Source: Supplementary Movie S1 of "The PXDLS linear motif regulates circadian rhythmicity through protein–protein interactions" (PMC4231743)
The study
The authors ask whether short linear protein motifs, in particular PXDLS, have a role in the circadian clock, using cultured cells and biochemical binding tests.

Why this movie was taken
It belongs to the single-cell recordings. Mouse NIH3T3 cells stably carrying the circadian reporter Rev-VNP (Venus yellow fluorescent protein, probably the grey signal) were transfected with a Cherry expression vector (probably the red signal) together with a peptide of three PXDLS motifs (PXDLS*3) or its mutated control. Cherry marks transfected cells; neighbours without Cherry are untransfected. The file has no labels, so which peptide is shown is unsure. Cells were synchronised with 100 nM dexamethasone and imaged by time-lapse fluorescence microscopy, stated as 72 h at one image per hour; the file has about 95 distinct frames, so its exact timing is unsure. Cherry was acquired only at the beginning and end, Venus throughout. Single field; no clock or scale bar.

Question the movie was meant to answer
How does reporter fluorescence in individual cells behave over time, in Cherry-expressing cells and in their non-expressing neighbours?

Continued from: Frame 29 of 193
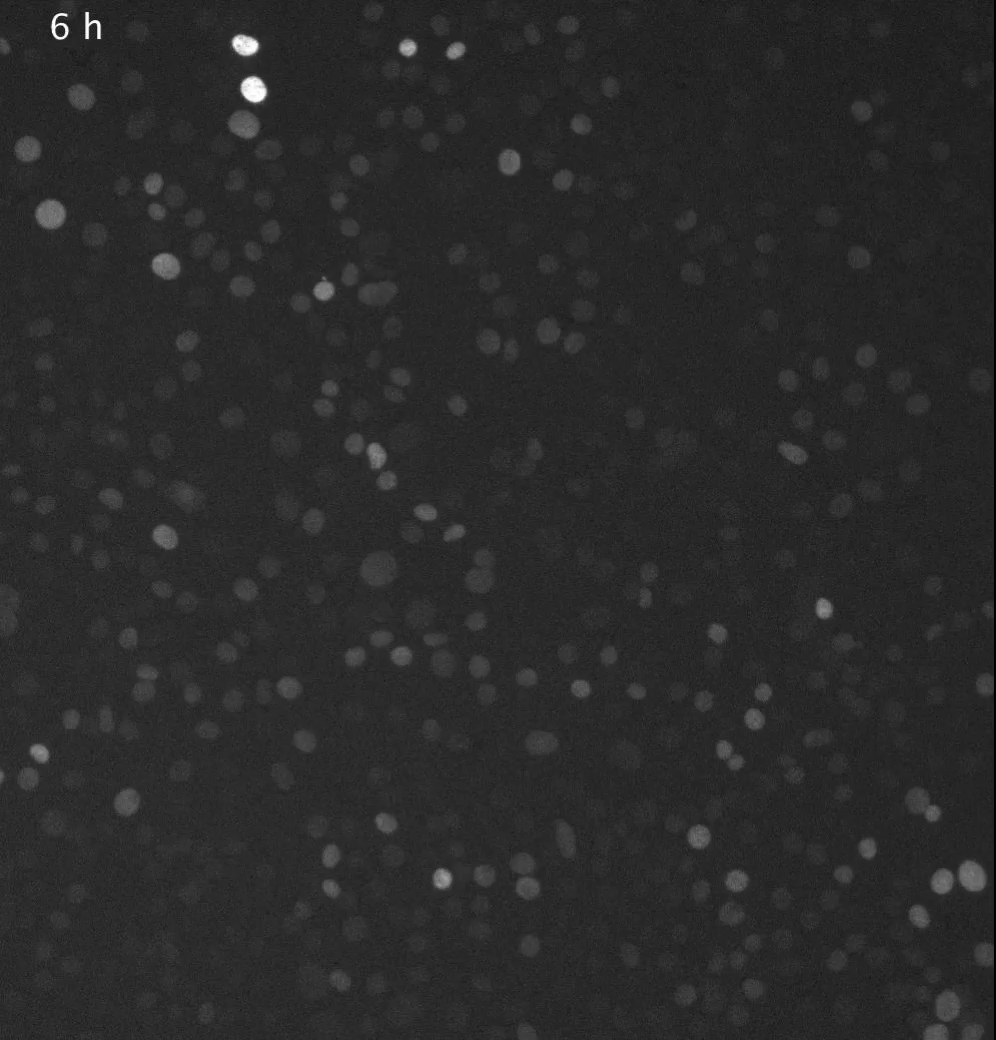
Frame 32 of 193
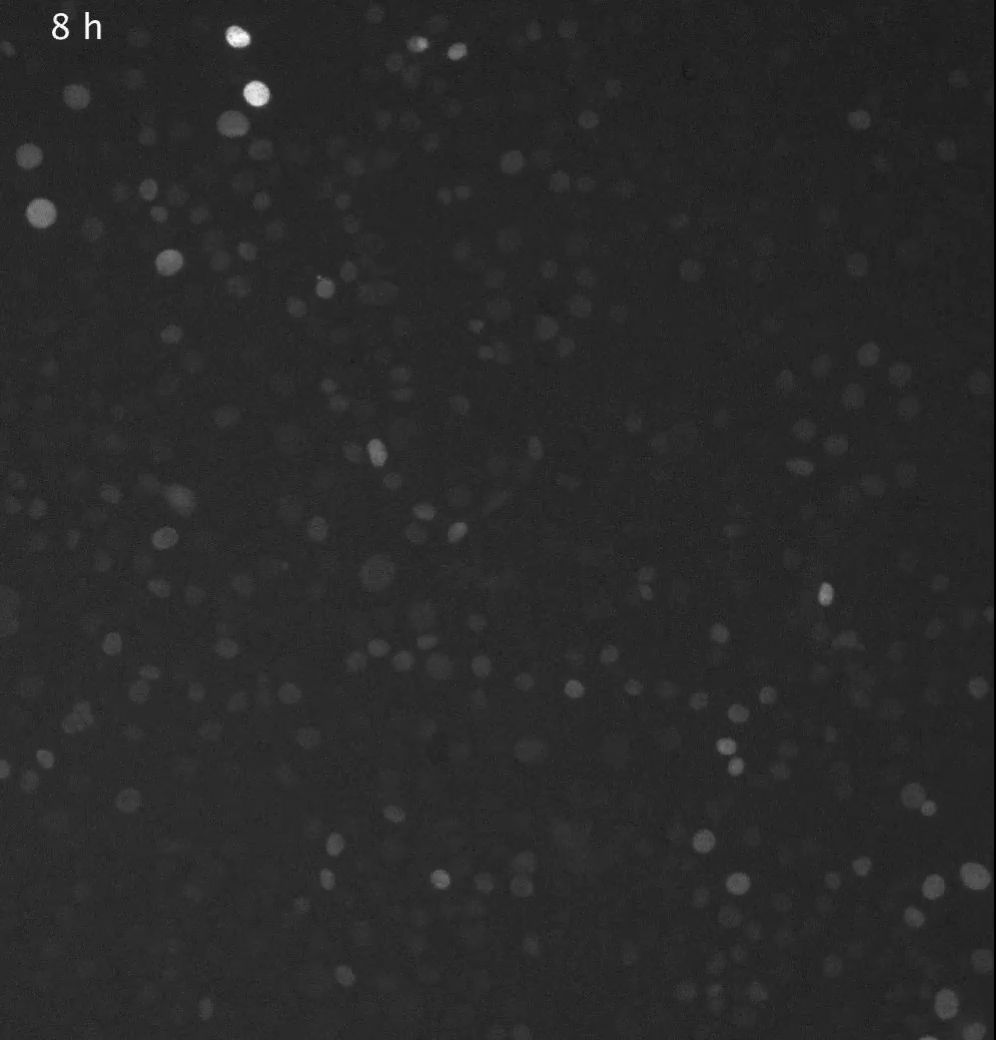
The population's reporter output keeps falling, now across most of the field. The nucleus with the small body dims again, and many mid-level nuclei sink close to background. The loss is uneven: the lobed nucleus left of centre and a close pair in the lower right largely hold their Venus while neighbours fade. Lamp loss alone would not explain that, so declining Rev-erbα promoter activity, with unstable Venus clearing behind it, is the better reading. A later rise is still needed to call this a trough, and I cannot yet separate the Cherry cells' behaviour.

Above centre, one rounded nucleus is replaced within the last hour by two smaller ones, probably a division. Near the top edge, another nucleus scatters into irregular patches at 7 h, then appears as a smaller, uneven body. Fragmentation in a dying cell or a disturbed mitosis could produce this. The formerly lobed nucleus is now a smooth oval, further supporting reversible deformation.

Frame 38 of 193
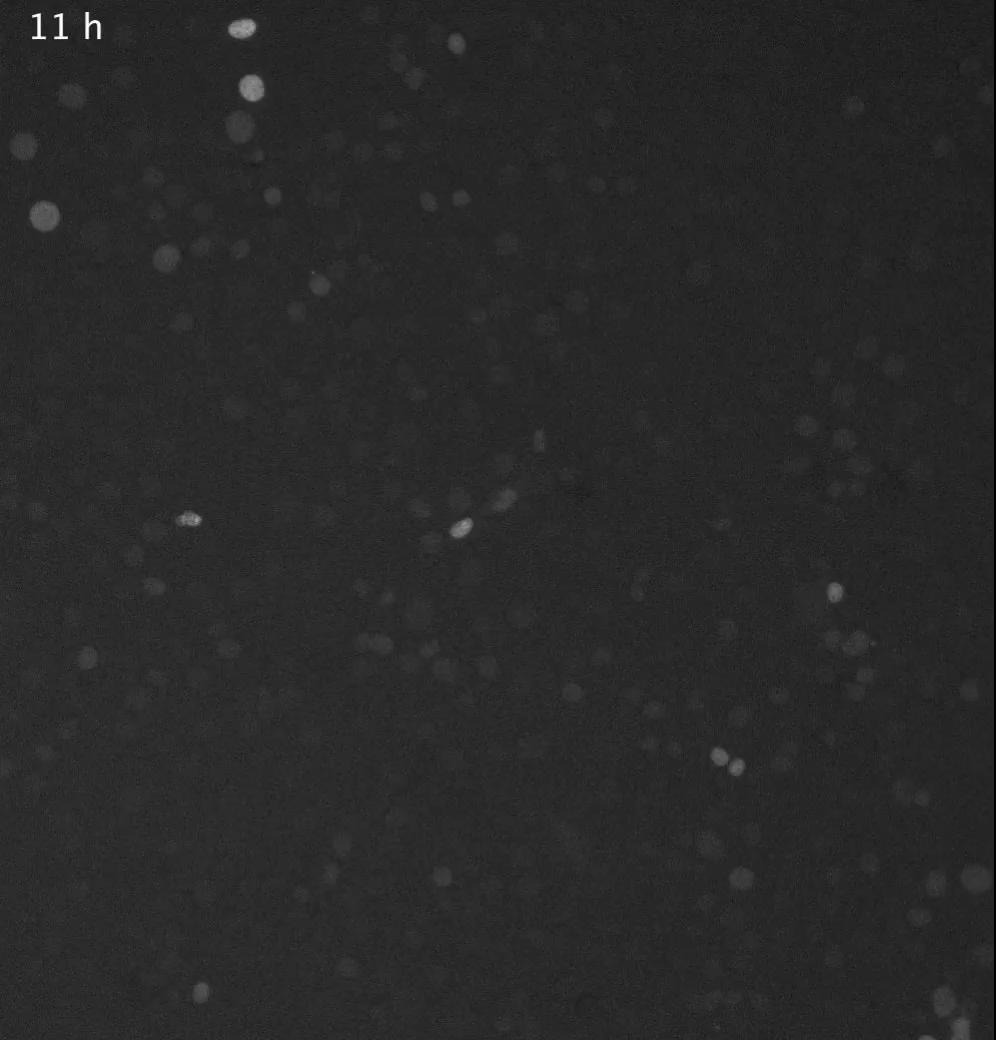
The clocks keep lowering Rev-VNP output across the field: most mid-level nuclei have sunk towards background by 11 h, and even the brightest near the top have dimmed. Near the centre, however, one nucleus and its elongated neighbour brighten against this trend. Bleaching or lamp loss alone cannot explain that, so declining Rev-erbα transcription with Venus turnover remains the better reading. The two risers may be out of phase or under stress; without Cherry I cannot tell whether they are transfected.

The formerly lobed nucleus, which had held its Venus, gives way at 9 h to two small, dim bodies on opposite sides of its old position, probably daughters. Mitotic dispersal, sharing and degradation would explain their rapid fading, although fragmentation remains possible.

Further left, a blurred nucleus breaks into patches at 9 h, then contracts into a bright, granular body by 11 h. With no daughters emerging, apoptosis or failed mitosis is likelier than the defocus I considered for a blurred nucleus in this area.

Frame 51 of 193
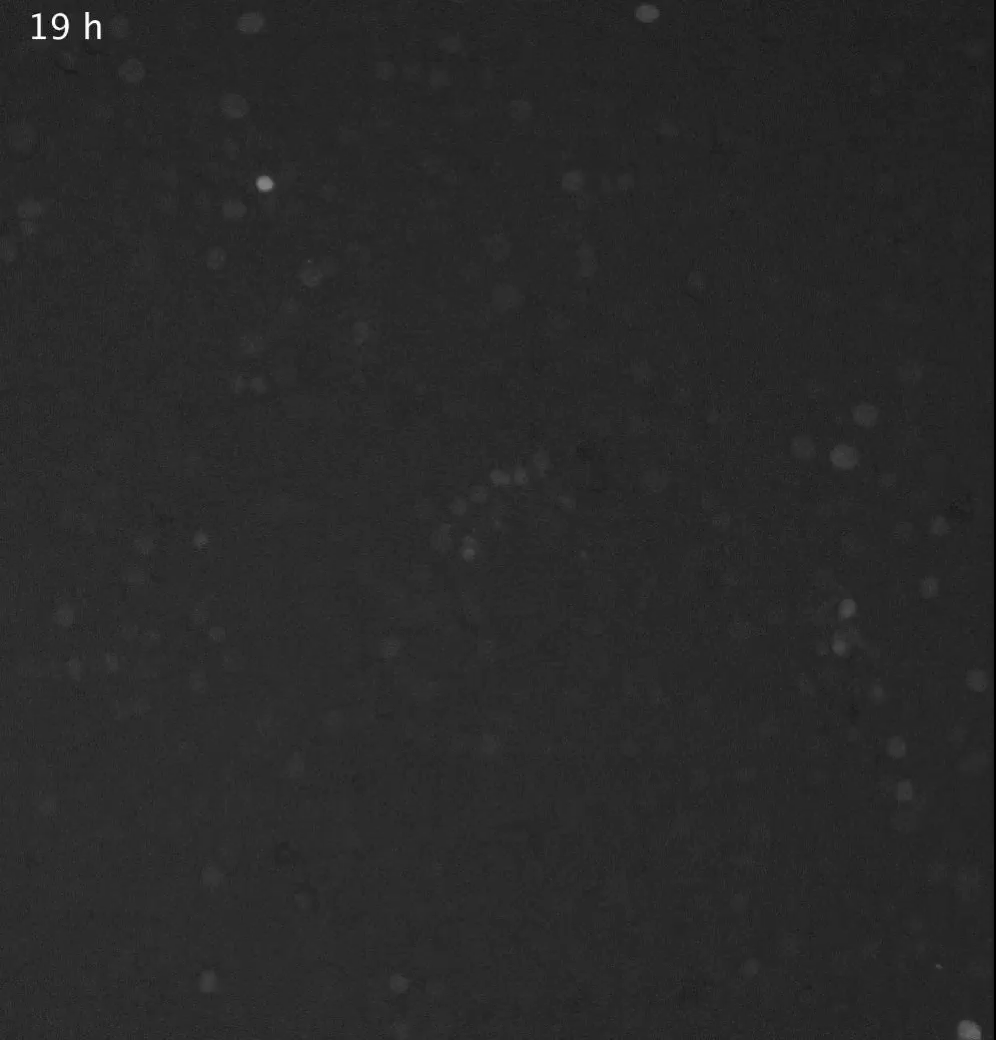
The clocks have carried Rev-VNP output to its lowest level so far. By 15-18 h most nuclei barely exceed background, and the very bright upper-left pair near the top has faded smoothly too, to less than a tenth of its early level, so even the strongest reporters follow the clock. At 19 h output edges up, led by a few nuclei right of centre that have been brightening since about 16-17 h. They could be the first to leave a trough, as PER/CRY repression lifts, but this needs more hours to confirm.

The two central risers both collapsed. The lower broke into granules by 13 h and beads by 14 h. Its elongated neighbour spread into a ragged patch at 15 h, then scattered into specks that largely cleared by 19 h. They were therefore probably dying, so their brightening should not be read as clock phase. They lie near the paired Cherry cells, so transfection stress is possible. The granular body further left split into lobes, swelled into one round body by 16-17 h, then abruptly collapsed to a small remnant at 18 h, as expected of a dying cell that swells and ruptures.

One small nucleus in the upper left has brightened since 13 h and rounded up, which may be promoter activity or condensation before death.

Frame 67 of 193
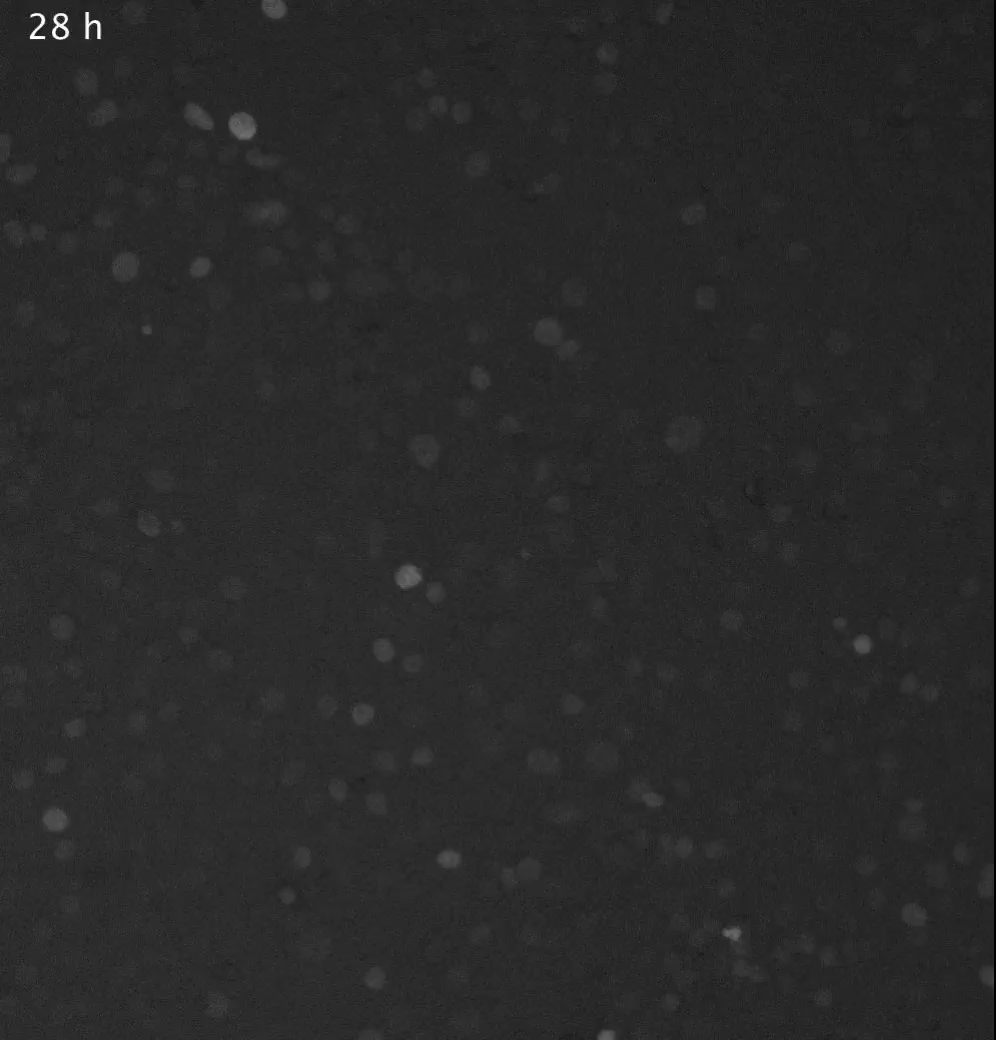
The clocks have left the trough and now pass a second crest. Rev-VNP returns in many scattered nuclei from about 19-20 h, and both total output and the number of visible nuclei peak at 26-27 h before slipping slightly by 28 h. This recovery rules out bleaching or lamp loss as the whole explanation of the earlier fall. It fits PER/CRY repression lifting so that CLOCK:BMAL1 can drive Rev-erbα again. The crest reaches only about a fifth of the opening output.

One upper-left nucleus is the lower member of the once very bright pair near the top: it climbs steadily from 19-20 h to a crest near 26 h, and its partner does the same, so these two cells have each fallen and recovered. The few nuclei right of centre that led the recovery crest near 20-22 h and then fade, so they are probably phase-advanced by several hours. A nucleus toward the top centre also crests early, near 22-23 h, while a central one brightens mainly after 26 h.

The compact bright nucleus in the upper left broke into patches at 22 h, favouring condensation before death over promoter activity. Near the lower-right edge, a small, bright, lobed body at 28 h may be another dying cell. Without Cherry, any peptide effect remains unresolved.

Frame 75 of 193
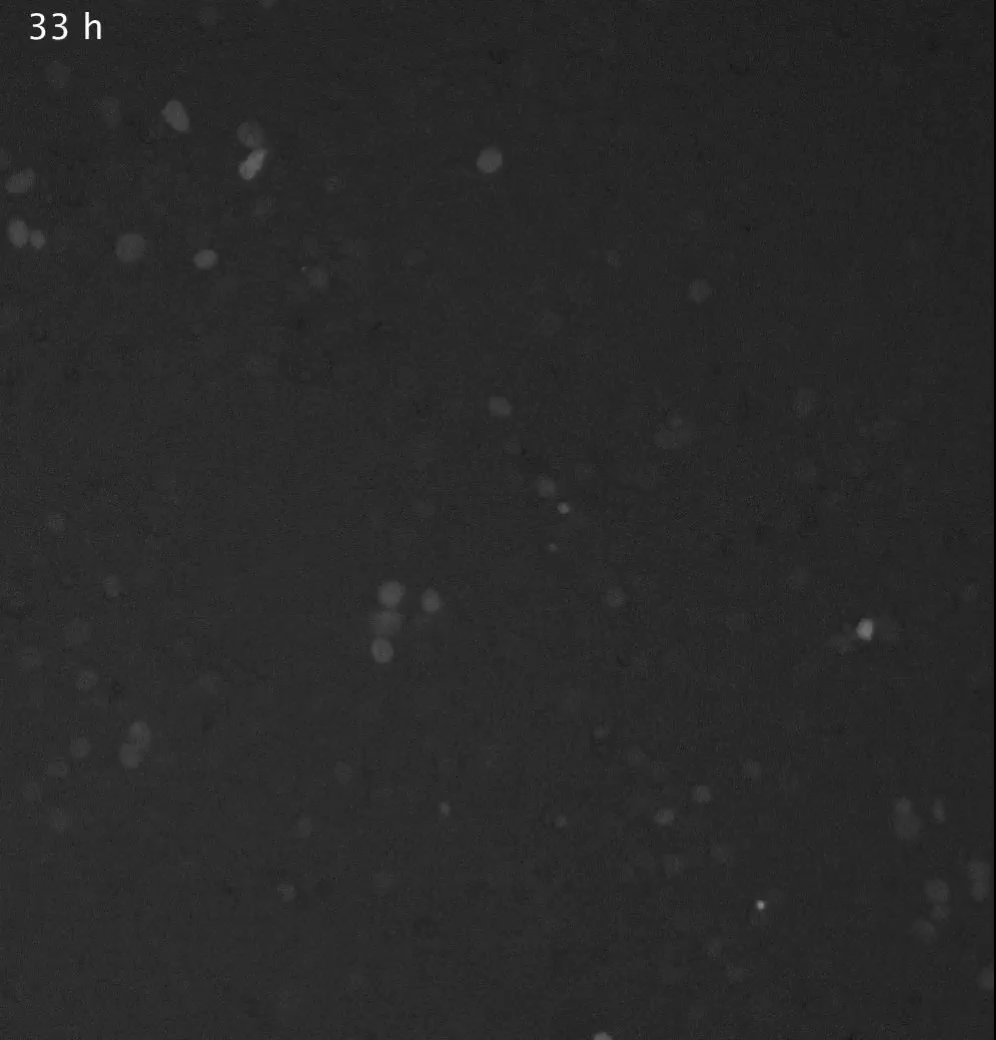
The clocks have passed a second crest and are lowering Rev-VNP output again. Venus still stood above background in many nuclei at 28-29 h, but most of them sink away between 30 and 33 h. The earlier fall began around 4-5 h, so the interval is roughly a day, as expected if PER/CRY repression is returning and short-lived Venus is clearing behind it.

The cells are less aligned than in the first cycle. The brightest upper-left nucleus and the bright one left of centre fade steadily, while the elongated nucleus just beneath the former, another toward the top centre and a left-edge pair brighten. The riser toward the top centre is not the nucleus that crested there near 22-23 h but a neighbour, so adjacent cells already run many hours apart. These risers are probably lagging in phase, though stress could also raise Venus.

The lobed body near the lower-right edge shrinks to a point, supporting cell death. One of two adjacent nuclei near the centre becomes a small bright speck at 33 h, probably condensing. The compact nucleus at right has gained Venus steadily since about 24 h while keeping its size; a late-running clock or stress would explain this better than death.

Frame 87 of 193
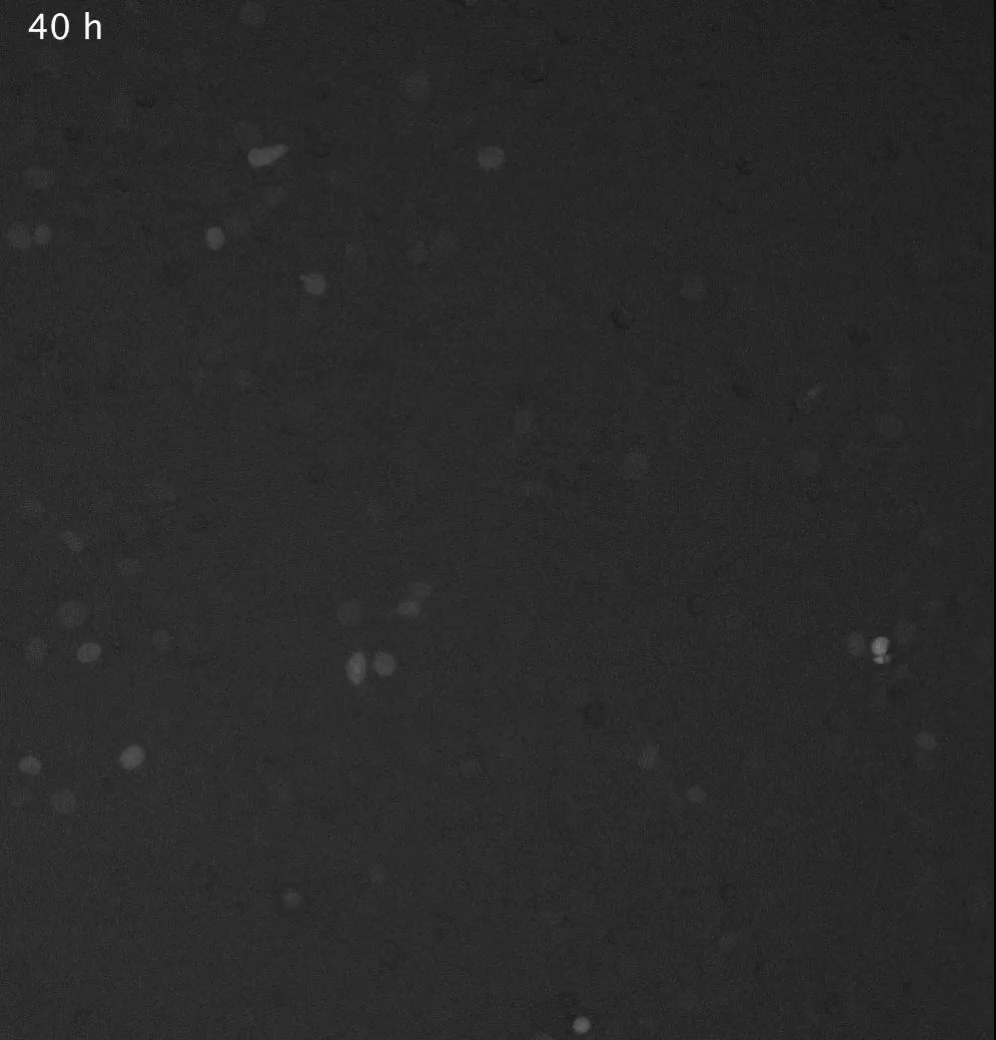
The clocks are settling into a second Rev-VNP trough, roughly a day after the one at 15-19 h, which strengthens the reading of recurring PER/CRY repression. Most nuclei are near background by 40 h, including the loose group at the lower-right edge. The elongated upper-left nucleus beneath the former leader crests near 34 h and the one toward the top centre near 35-36 h, some nine hours after the population; both then dim, as does the left-edge pair after about 38 h. This supports my suggestion that they lagged in phase rather than brightened from stress.

Synchrony is still loosening: two lower-left nuclei and one below the upper-left group stay bright or brighten as others fall, so their clocks are probably out of phase.

Cell loss also shapes the signal. A large upper-left nucleus fades, becomes a small, compact body at 36 h, then shrinks and disappears, probably condensing before death, although mitosis is possible. The compact nucleus at right has acquired a small extra lobe beside a larger, still bright main body. A micronucleus or distorted nucleus would explain this as well as apoptosis, because the main body has not shrunk or lost Venus. Without Cherry, none of this can be assigned to the peptide.

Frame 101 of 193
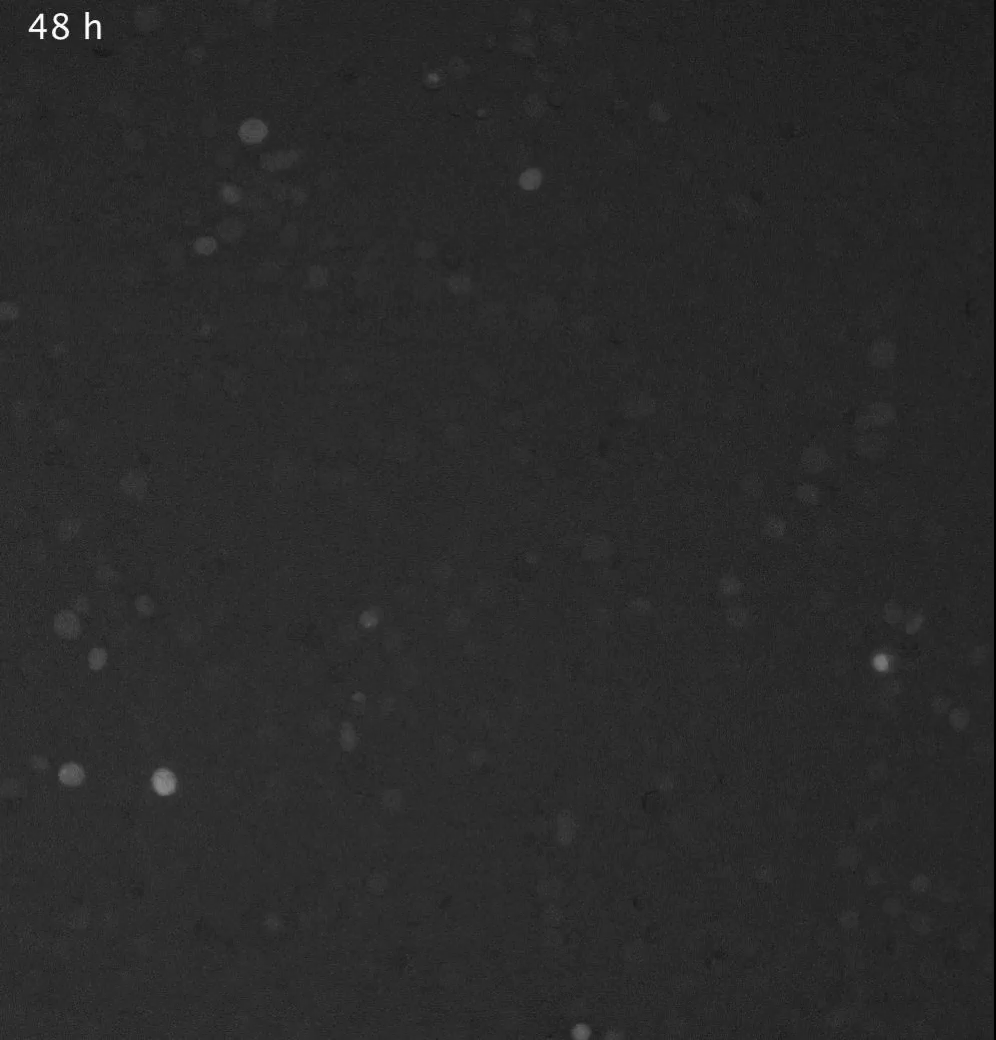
Many clocks are beginning to leave the second trough, about a day after the first recovery at 19-22 h. Output stays low through 43 h, then by 47-48 h faint nuclei return across the right side. A round upper-left nucleus reappears from about 44 h and becomes conspicuous; it is probably the former upper-left leader, now starting another cycle. Toward the top centre, the nucleus that faded by 43-44 h and the one that brightens by 47-48 h are two neighbours, seen side by side at 44-46 h. The riser is probably the cell that crested there near 22-23 h, so these two adjacent clocks run nearly in antiphase.

Phases remain spread elsewhere. The brightest lower-left nucleus climbs throughout, and a faint neighbour joins it, while the upper-left elongated nucleus and the one below that group decline.

The close pair left of centre may be leaving the rhythm: one nucleus narrows and fades, while its partner is a small compact body at 45 h and only a speck at 48 h, suggesting condensation, although division is possible. The body at right has lost its extra lobe and is a single, smooth, bright nucleus again, so my suspicion of apoptosis there is weaker. Any peptide effect remains unresolved.

